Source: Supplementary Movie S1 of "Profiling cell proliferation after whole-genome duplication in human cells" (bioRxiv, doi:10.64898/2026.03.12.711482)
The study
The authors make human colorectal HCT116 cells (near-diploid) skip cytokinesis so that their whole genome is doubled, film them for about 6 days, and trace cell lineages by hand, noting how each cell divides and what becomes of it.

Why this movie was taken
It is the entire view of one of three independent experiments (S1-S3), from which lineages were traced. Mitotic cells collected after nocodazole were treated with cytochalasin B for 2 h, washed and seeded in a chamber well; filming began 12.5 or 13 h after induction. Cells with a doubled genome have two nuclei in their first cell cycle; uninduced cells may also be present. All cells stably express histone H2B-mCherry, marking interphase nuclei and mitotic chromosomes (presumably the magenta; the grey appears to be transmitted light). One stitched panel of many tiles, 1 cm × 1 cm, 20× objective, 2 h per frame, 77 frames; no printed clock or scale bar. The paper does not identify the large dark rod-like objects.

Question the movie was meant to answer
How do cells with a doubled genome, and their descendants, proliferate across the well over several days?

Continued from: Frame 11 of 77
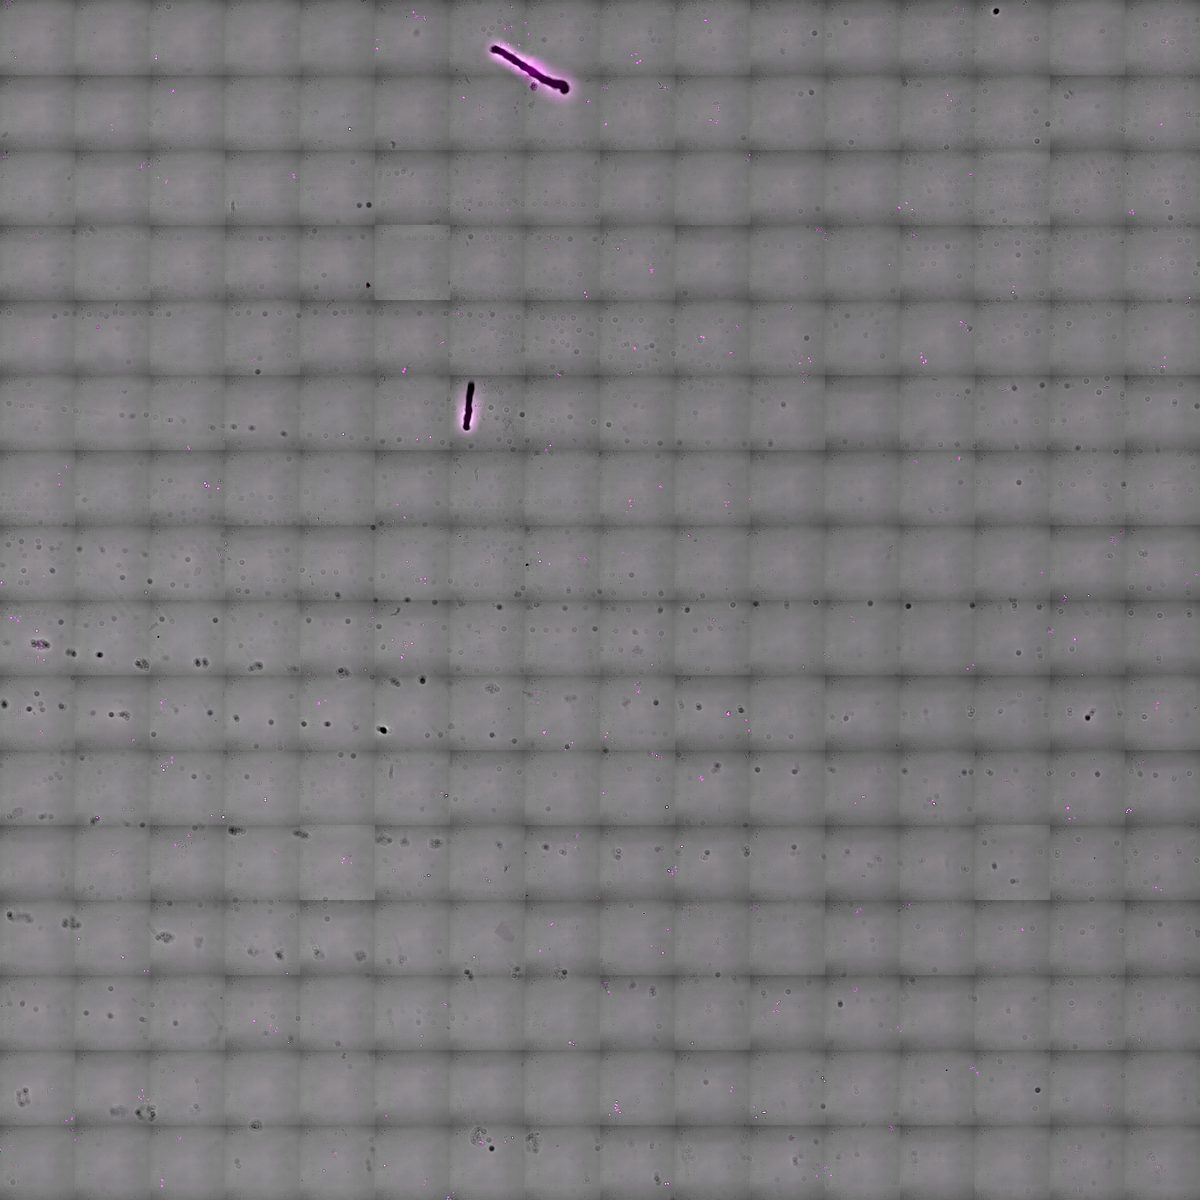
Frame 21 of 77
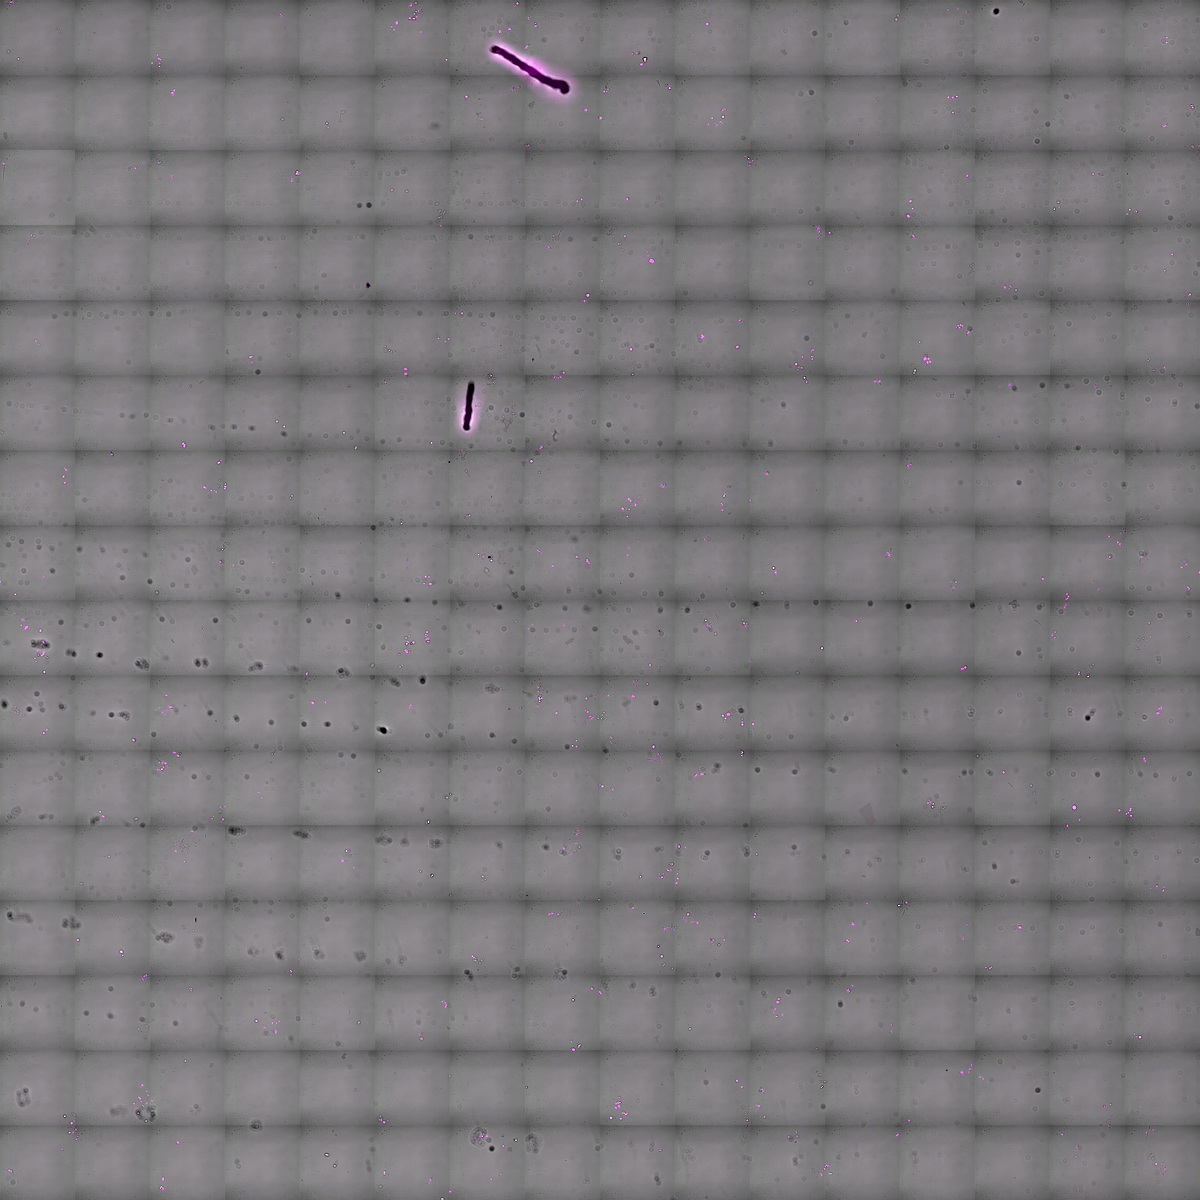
The population is proliferating, but unevenly and more slowly than one doubling per cycle: resolved H2B-mCherry points rise by about half over these 20 hours, roughly one HCT116 cycle. By about 53 h some founders head families of up to ten points while about 125 sites still show one. Gains build steadily left of the larger rod, near the bottom of the well, and in a group below and left of the smaller rod. The family at the left edge around the largest dark body spreads without a net gain.

One founder above and right of the smaller rod shows how a lineage can stall. Its H2B signal is a single lobed body, the whole cell rounds into one refractile sphere at about 43 h, and two hours later a single lobed body is back, with no separated daughters. Mitotic slippage or another failed cytokinesis would do this, leaving one large, probably polyploid cell; a very brief detachment without mitosis is less likely. It then brightens and fuses into one compact outline by the end.

Other small sites may hold p53-arrested or slow-cycling cells, or lose daughters as fast as they make them. Uninduced cells may head some of the faster families, so patch size alone does not reveal ploidy.

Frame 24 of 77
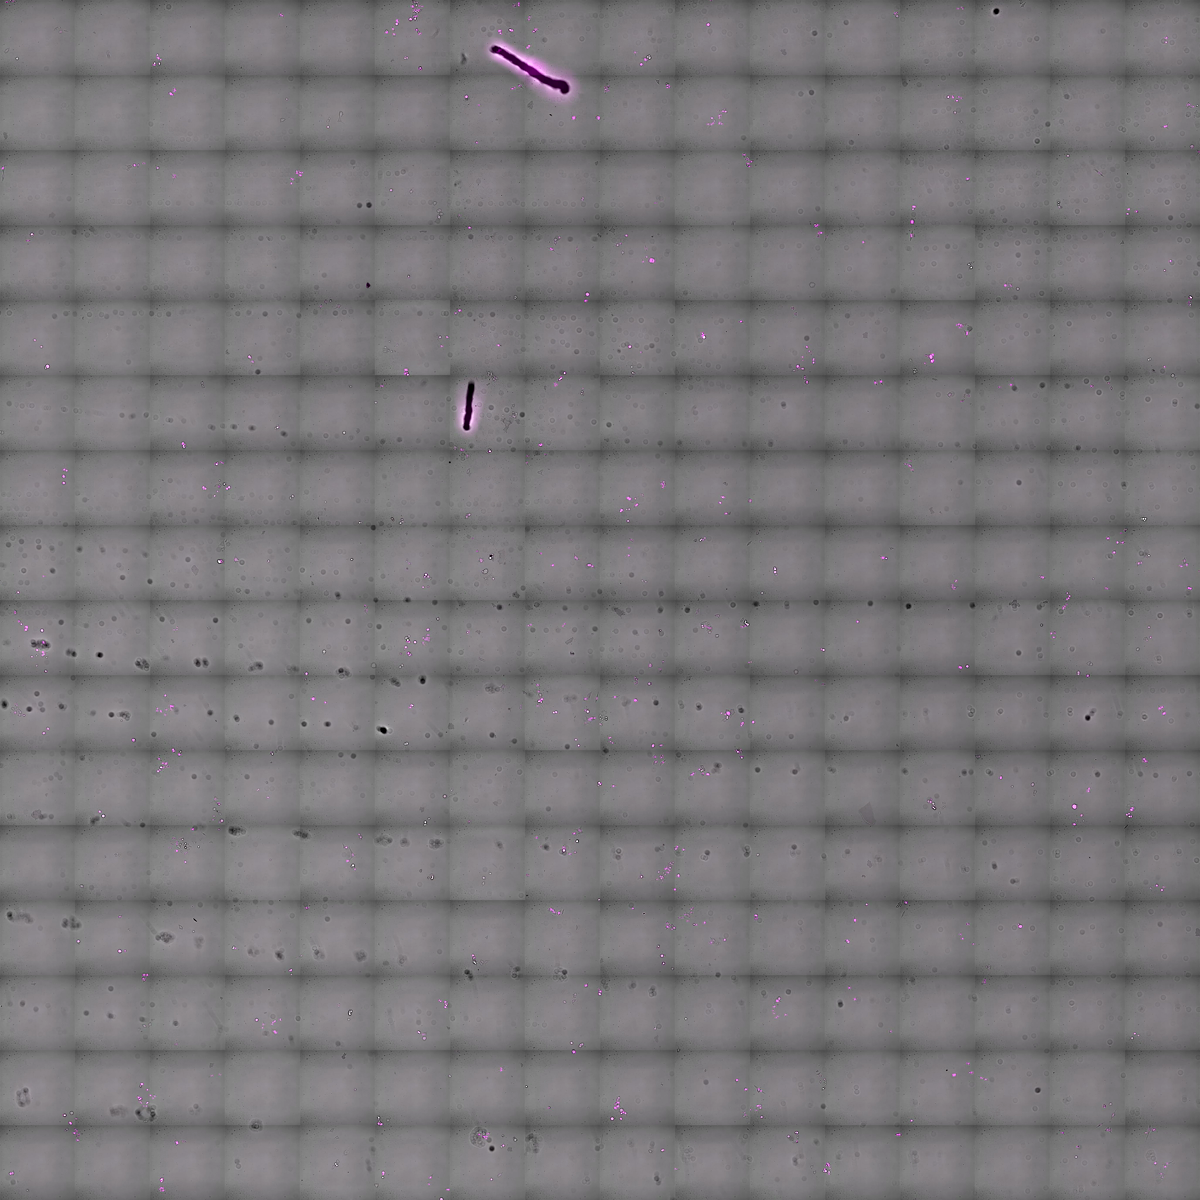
Growth continues slowly to about 59 h: resolved H2B-mCherry points rise by under a tenth in six hours, a fraction of an HCT116 cycle, and most groups keep their size and place.

Near the right side of the well, the very bright signal is not one nucleus but a tight group of several large, bright bodies within about 60 µm. They shift and merge in outline over the six hours without a clear gain in number. They could be the lobes of one multinucleate cell or a few DNA-rich daughters pressed together; persistence in all four frames argues against a normal mitosis, which would be over well before six hours.

To the right of centre, one cell of a pair turns brightly refractile about halfway through and remains so, consistent with rounding for division or death. No family visibly disappears, so there is no sign of wholesale loss.

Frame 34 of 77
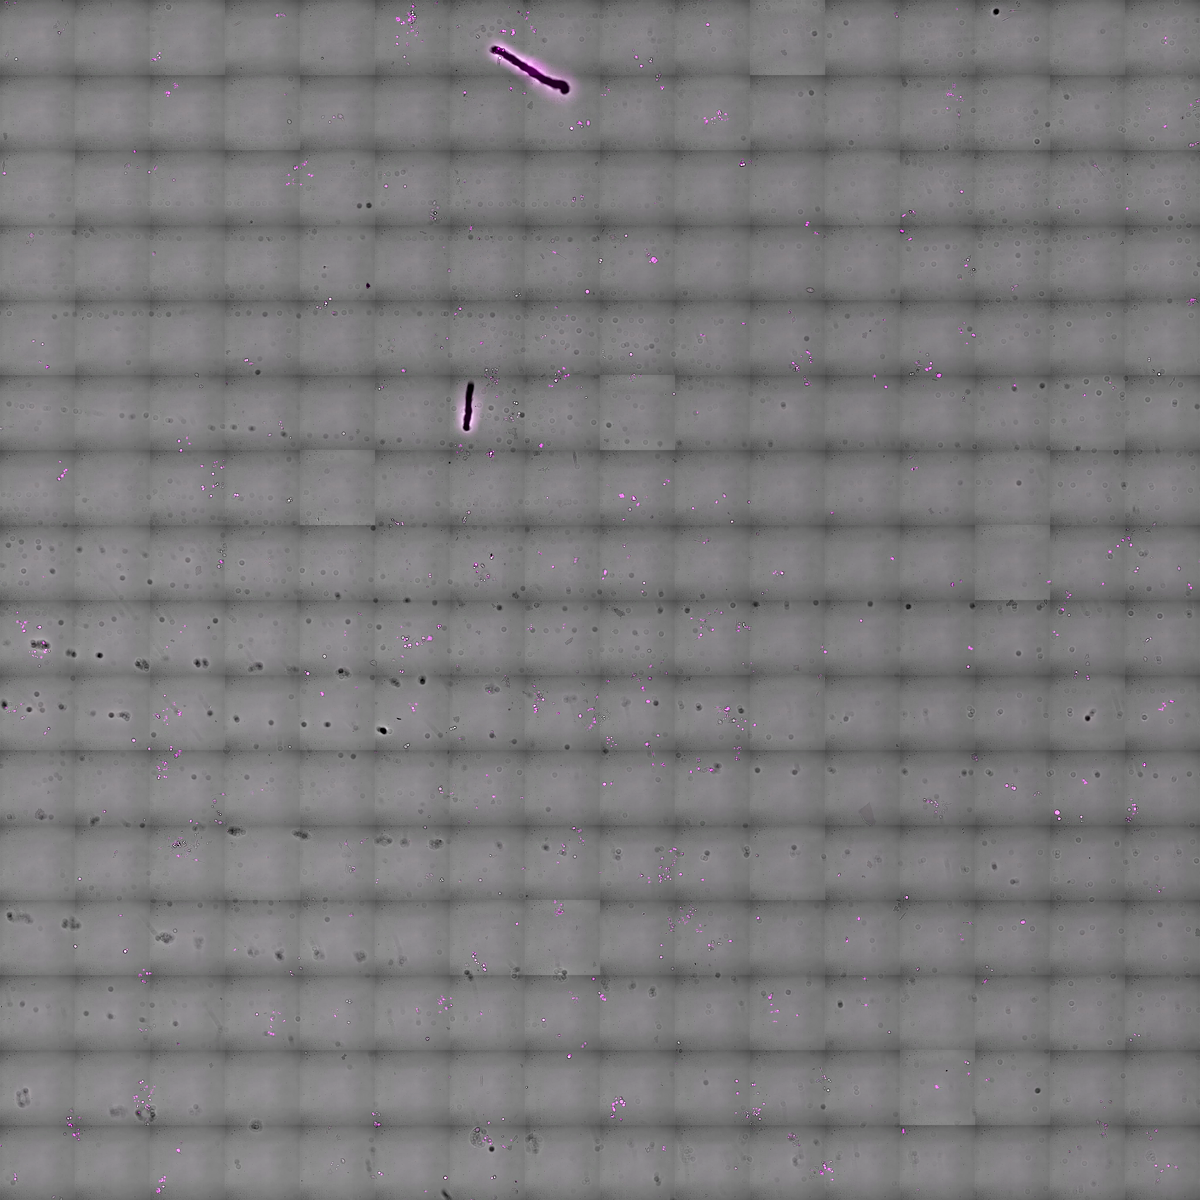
The resolved nuclei increase by about a third over 20 hours, to about 79 h. That is well short of the doubling one full cycle would give, so many lineages are arrested, slow or losing cells while a minority expand. H2B-mCherry points accumulate below the smaller rod, where a sparse site becomes a small cluster, and in the family farther below and left of it. The family left of the larger rod looks denser and more tightly packed, as expected if daughters stay together; HCT116 cells are epithelial and adhere through cadherins. Other families remain loose.

The bright group near the right side comes apart. About halfway through, its bodies separate, and one large rounded body moves about 0.1 mm away while three or four smaller ones stay behind. Separate movement shows that it was a group of cells, at least by then, rather than one nucleus. The unequal sizes would suit uneven division or a polyploid cell beside smaller relatives.

The compact bright site above and right of the smaller rod still never splits. Its H2B signal rises by roughly a fifth, as histone made during growth or DNA replication without division would give; arrest of a large cell fits better than gains offset by death.

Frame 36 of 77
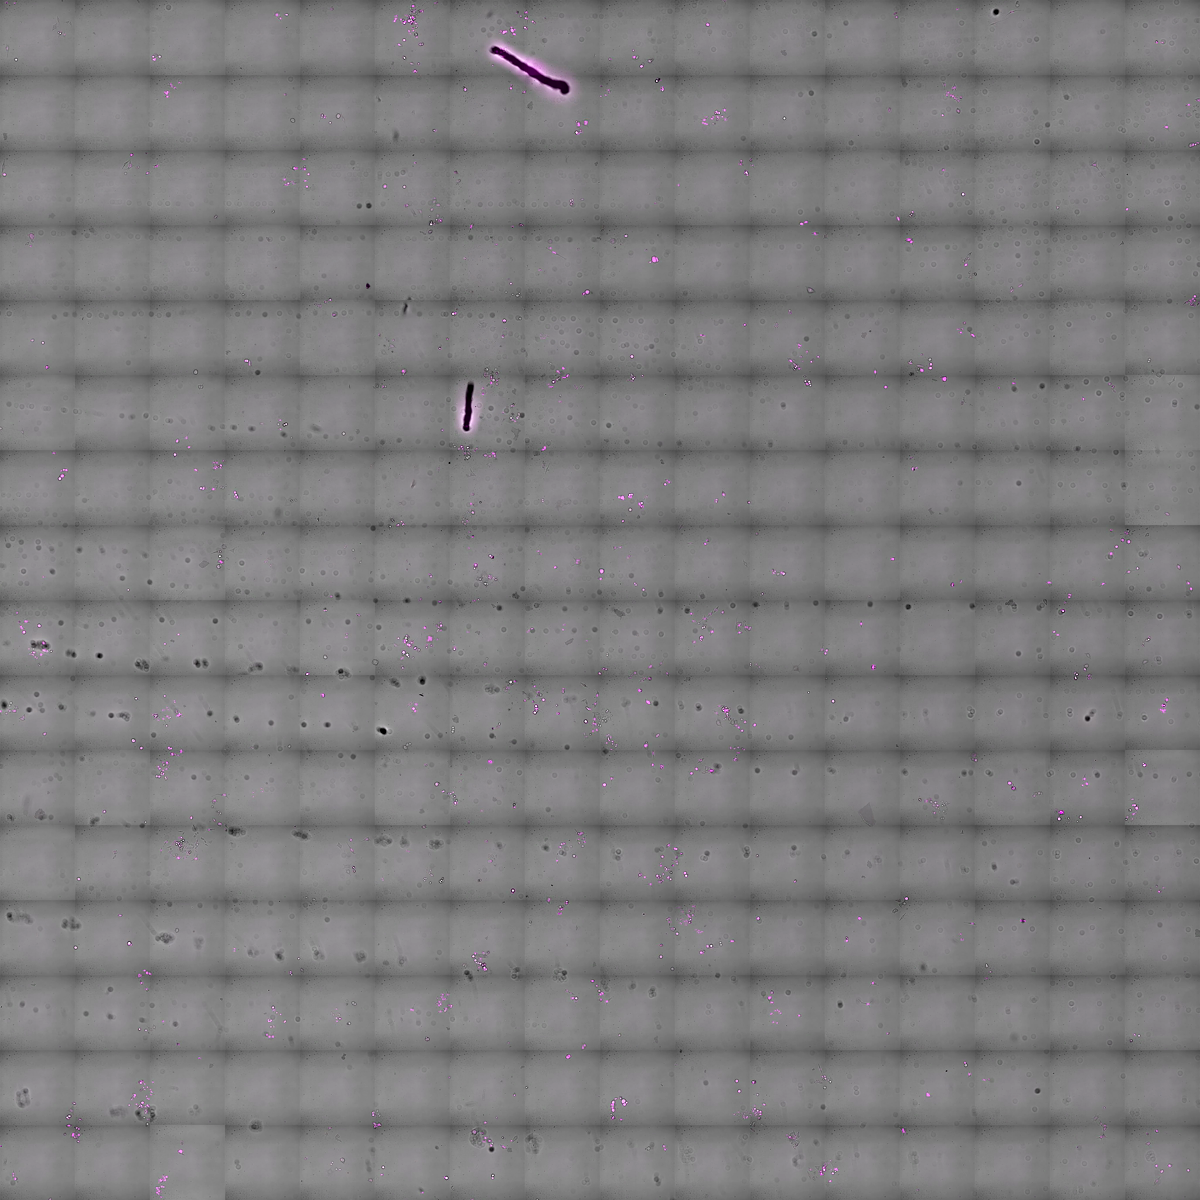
Most families gain little, as expected from only four hours (now about 83 h), a small part of an HCT116 cycle. The large bright body near the right side neither divides nor fragments. It stays a single H2B-mCherry mass of steady size and signal in all three frames and drifts another 50 µm or so from the smaller cells it recently left. Those neighbours spread into a loose line, several of them round and refractile. A polyploid cell in a long interphase would look like this; a mitotic arrest cannot be excluded from shape alone. The trio of points above and to its right was already there, so it is not a new division.

Below the smaller rod, single round cells and nuclei begin to appear in previously empty ground. They turn up too fast to have been born there, so loosely attached cells are probably settling. The group low in the centre of the well draws into a narrow column, probably through local movement. The compact site above and right of the smaller rod remains one body.

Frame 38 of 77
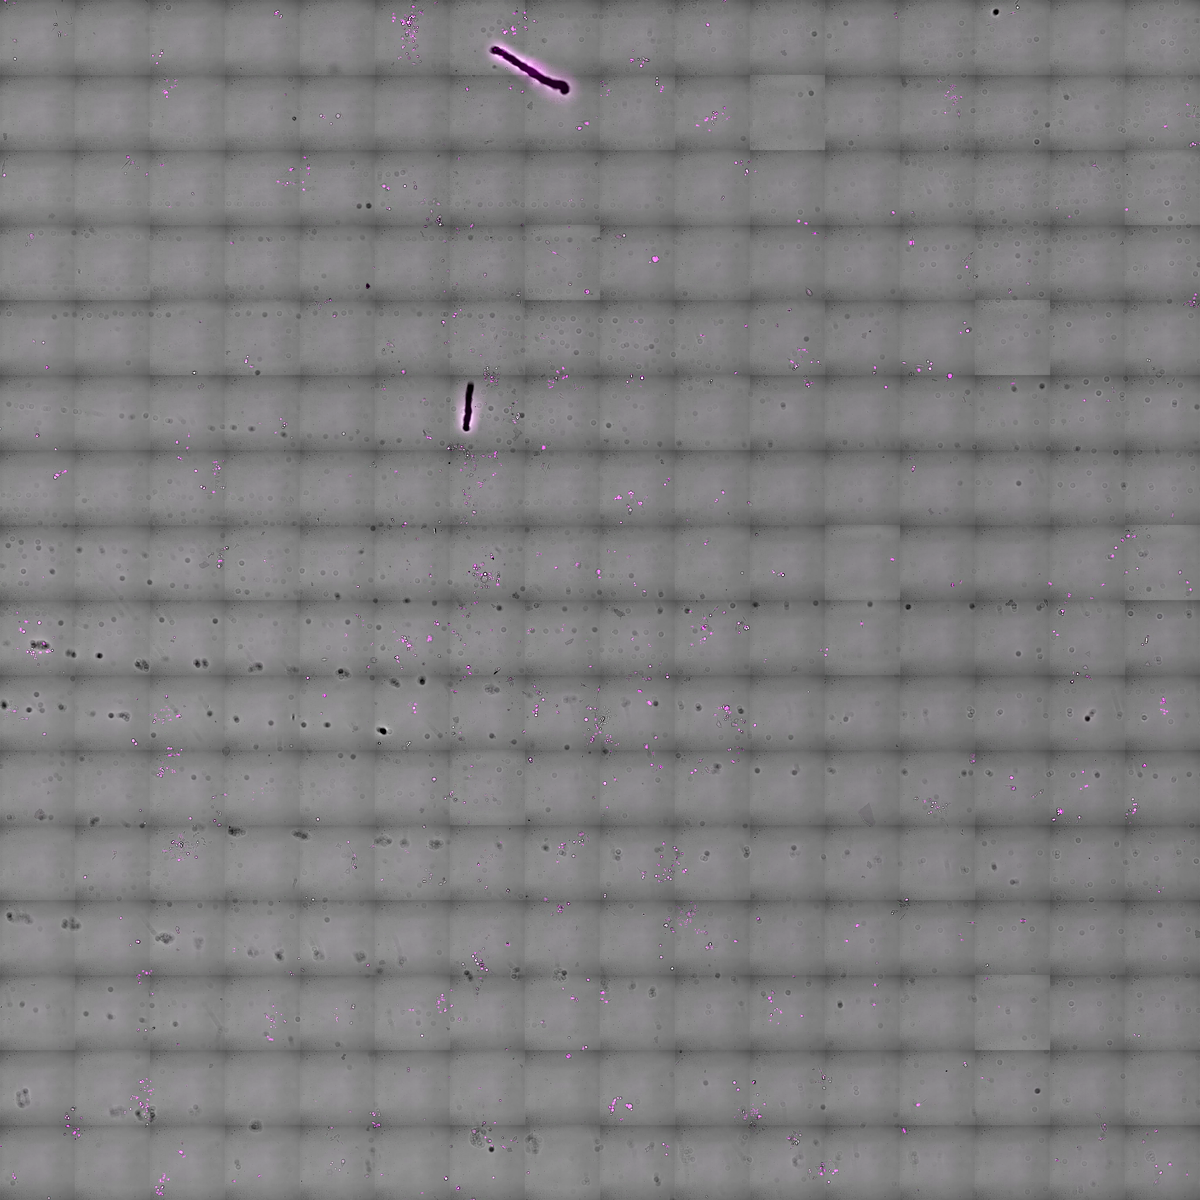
Loosely attached cells are arriving along a strip beneath the smaller rod. In the family a little below it, H2B-mCherry points more than double in these four hours (now about 87 h), from about 9 to 21, and other nuclei string out between it and the rod. HCT116 cells cannot divide that fast, so settling or sideways transport must supply most of them; many are round and refractile, as weakly attached cells would be. The family left of the larger rod, by contrast, holds nearly steady, and the population as a whole gains little.

In the family just right of the well's centre, nuclei draw slightly closer, which points to movement rather than growth. The narrow column low in the centre opens out again, so that arrangement was transient.

The large bright body near the right side remains one rounded mass, still neither dividing nor breaking up. The compact site above and right of the smaller rod also remains single.

